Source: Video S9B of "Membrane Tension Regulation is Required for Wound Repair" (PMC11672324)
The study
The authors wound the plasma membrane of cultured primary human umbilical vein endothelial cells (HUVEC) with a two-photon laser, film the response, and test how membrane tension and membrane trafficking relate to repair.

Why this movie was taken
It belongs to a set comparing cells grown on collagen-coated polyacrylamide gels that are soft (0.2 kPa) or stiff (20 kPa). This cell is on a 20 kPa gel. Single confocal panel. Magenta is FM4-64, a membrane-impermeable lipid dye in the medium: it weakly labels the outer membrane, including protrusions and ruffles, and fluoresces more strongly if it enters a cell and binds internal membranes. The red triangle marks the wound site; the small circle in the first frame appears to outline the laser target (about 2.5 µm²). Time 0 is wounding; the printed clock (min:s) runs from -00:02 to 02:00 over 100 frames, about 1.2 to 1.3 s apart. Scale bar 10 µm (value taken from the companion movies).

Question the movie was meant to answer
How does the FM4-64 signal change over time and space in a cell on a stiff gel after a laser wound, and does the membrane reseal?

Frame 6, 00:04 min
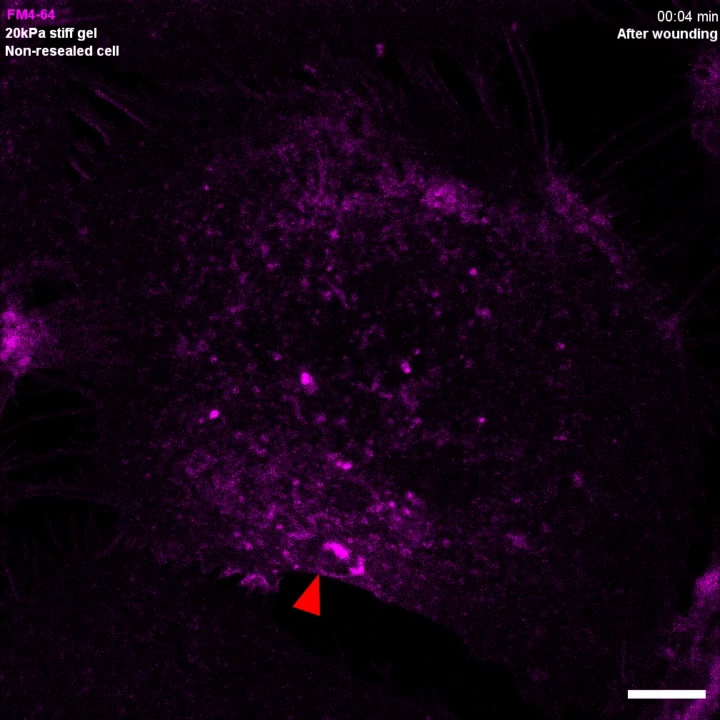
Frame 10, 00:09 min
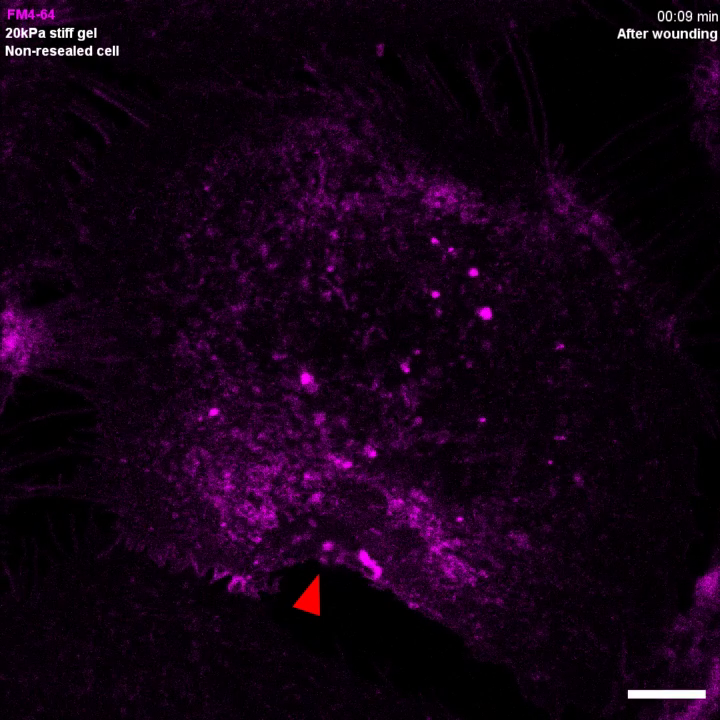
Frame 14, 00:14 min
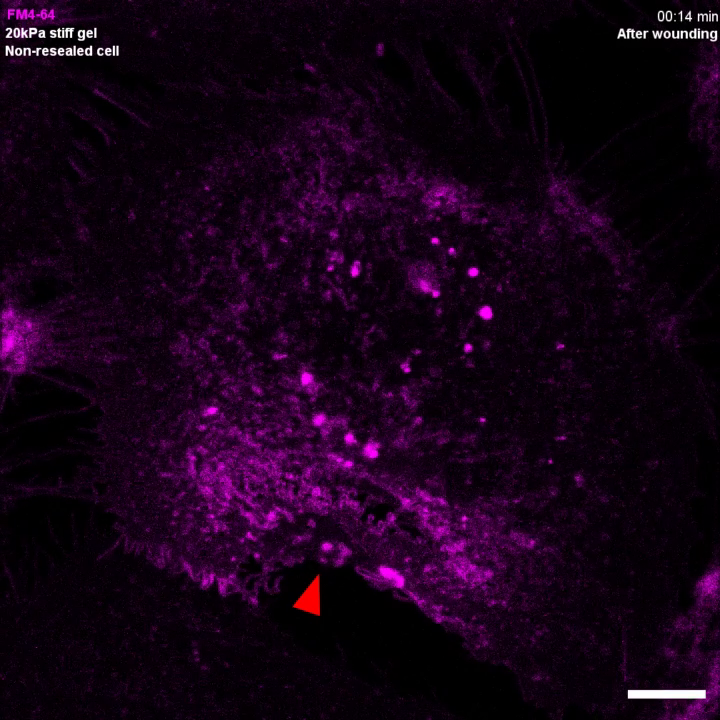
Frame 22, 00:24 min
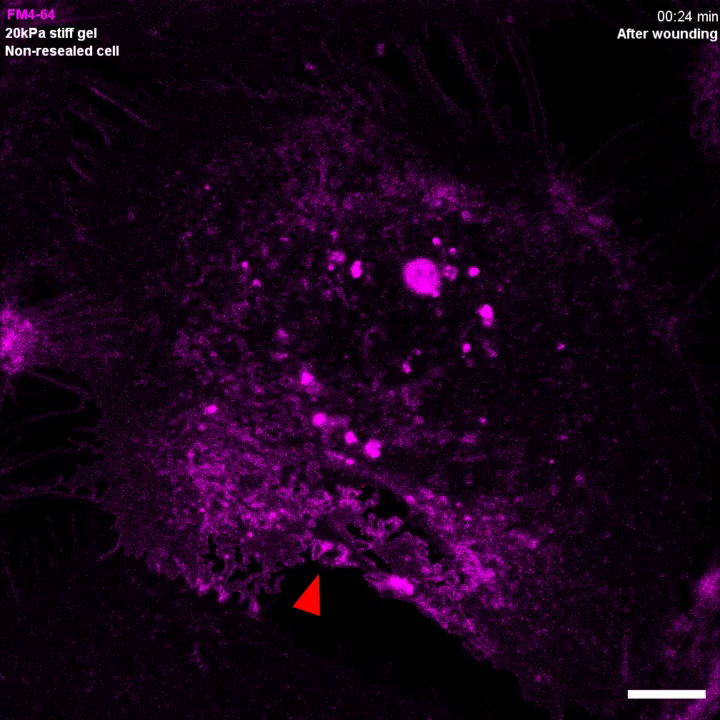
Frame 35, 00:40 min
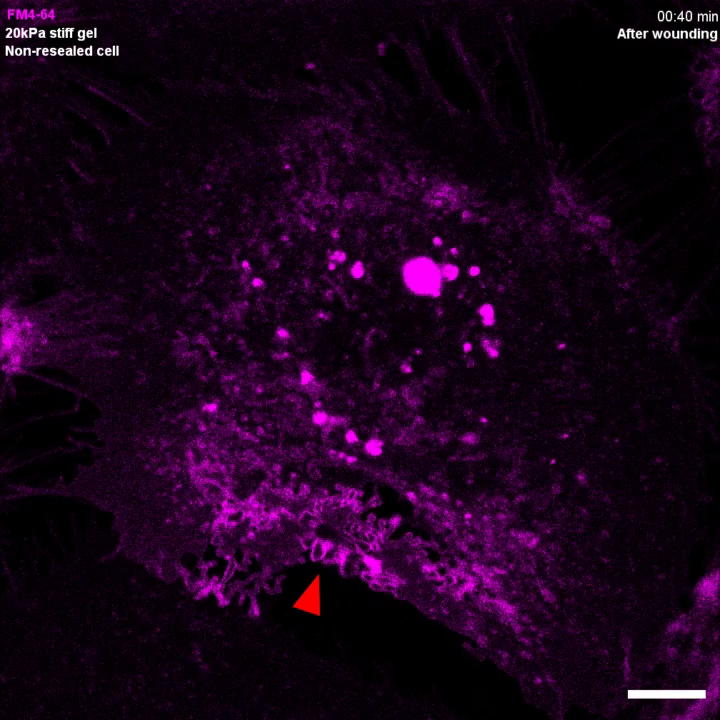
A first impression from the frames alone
New puncta often switch on touching puncta that are already bright, as if dye spreads from compartment to compartment. The notes found no order by distance from the wound, but there seems to be local order. A new body appears against the row punctum at about 00:43, another against its neighbouring cluster by about 00:46, and the far-side puncta grow into pairs and multi-lobed clusters from about 00:25 onward. Endothelial cells have calcium-regulated lysosomes and Weibel-Palade bodies, and compound (granule-to-granule) exocytosis is known in endothelium. My inference is that one compartment opens to the medium, then others fuse with it and gain dye through it. This would explain all-or-none onset, clustering and the lack of a radial front. Simple crowding of lipid-rich organelles near the nucleus is the main alternative.

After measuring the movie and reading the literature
Bright bodies light beside lit ones by chance
In one wounded vessel-lining cell that does not reseal, internal bodies suddenly take up dye next to already bright ones no more often than their crowded positions predict, although one large body seems to fill from a small bright spot touching it.

The general claim fails its own test. In this one cell, bodies that take up dye do light against lit neighbours, but no more often than crowding predicts. Whether any of them fuse, or open to the medium, cannot be tested here.

The cell is wounded at its edge on a stiff gel and never reseals. Around the nucleus, dark compartments become very bright with FM4-64. This is real: there are no repeated frames, drift is at most about 3 px, and single bodies jump in place from background to near saturation within one to three frames, as late as frame 87.

Touching is common: 8 of 13 late bodies lit against one already lit; five did not. But in a packed arc most unlit bodies soon have a lit neighbour. With onset times shuffled over the same positions, contact onsets are at chance (33 bodies, 11 observed, 14.5 expected, p=0.94; other merging rules agree). Neighbours do not light at similar times either. A threefold contact effect would usually have been found, a twofold one often missed. One measurement went the other way: an excess at centre distances within 10 px (4 against 0.6), one of eight radii, which by eye looks like lobes of single bodies.

One event of ten tested deserves keeping. A small punctum lights at frame 7. Four frames later a dark body some 5 um across begins to fill beside it, and the signal crosses it over about seven frames. The punctum does not dim while the body collects about fourteen times its signal, so a fixed stock of dye was not shared out. However, the gradient also roughly faces the wound, which fits equally well. Of ten bodies with lit neighbours, four fill clearly toward the neighbour, three weakly and three away; halo affects some.

Bodies also switch on in a resealed stiff-gel cell and a soft-gel cell with little dye entry. That leans toward individual opening over staining from a flooded cytosol, but does not settle it. Convincing contact filling was seen in neither, 0 of 2.

The paper reports massive influx and, in similar non-repaired cells, excess endosome exocytosis, but not this ordering in what I read. Contact fusion is known in endothelium, and dye imaging of one body fusing onto another is published in lung cells. The same laboratory showed wound-triggered lysosome exocytosis here. What is left as new is one unproven instance. LAMP1-pHluorin or P-selectin-pHluorin with FM4-64, with and without calcium, would decide.

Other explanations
1. Sequential compound exocytosis as the general rule (first reader), about 10%. For: the large body, (387,460) and (447,292) fill toward lit neighbours. Against: its own refutation test was met; 3 of 10 fill away; 5 of 13 late bodies had no contact.
2. Independent opening to the surface (lysosome-related or other granules), about 50%. For: abrupt onsets; bodies also switch on in a resealed stiff-gel and a soft-gel cell; the same laboratory showed LAMP1-pHluorin exocytosis near and far from wounds. Against: not tested by any marker here, and some bodies rise slowly.
3. Dye entering the cytosol through the open wound and staining lipid-rich bodies, about 35%. For: this cell never reseals, many bodies lie on the wound side, and the large-body gradient roughly faces the wound. Against: asynchronous onsets, no order by wound distance, and a soft-gel body filling with little dye influx and no lasting directional front.
4. Bodies moving into focus, about 5%. Against: they brighten in place. No z-stack exists to exclude it.
5. Optical halo from saturated neighbours: explains part of the apparent touching and perhaps the 10 px excess, but not isolated onsets.

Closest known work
Nearest, PMC2882333 (passages read): in alveolar type II cells, FM 1-43 shows one lamellar body fusing with the surface and a second then fusing to it (Figure 1D). Same: styryl dye lighting large bodies in sequence by contact. Differs: secretagogue, another cell type, no wound. Left as new: only one possible instance after wounding in an endothelial cell.
PMC5558267 (passages read): HUVEC Weibel-Palade bodies undergo cumulative exocytosis, about 10% of fusing bodies in controls; it cites secretory pods and CD63-GFP transfer, and found live FM dye imaging hard to quantify. Differs: no wound; electron microscopy.
PMC10161044 (passages read): wounding HUVEC triggers early-endosome and lysosome exocytosis, near and far. Same: wound, cell, dye. Differs: no passage on compound fusion came up in a keyword search.
PMC8717947 (passages read): review of compound and cumulative Weibel-Palade body fusion.
PMC439782 (abstract only): calcium-dependent lysosome exocytosis with restricted pores.

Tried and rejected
Centre-to-centre and outline-based hazard tests, nearest-neighbour onset differences and Knox tests at several radii, thresholds and merging rules: null, except the 10 px centre distance, set aside as probable lobes of one body (judged by eye). Loss of dye from a donor as its neighbour lights: not seen in the clearest pair. Order by wound distance: none. Two late close-by lobes in S9A: at least one pair looks like a moving two-lobed body rather than a new onset. Lasting directional front in the soft-gel body: absent.
Could not be run: organelle identity, opening to the medium, calcium dependence, focus change in z; these need pHluorin reporters, a calcium channel or a z-stack.

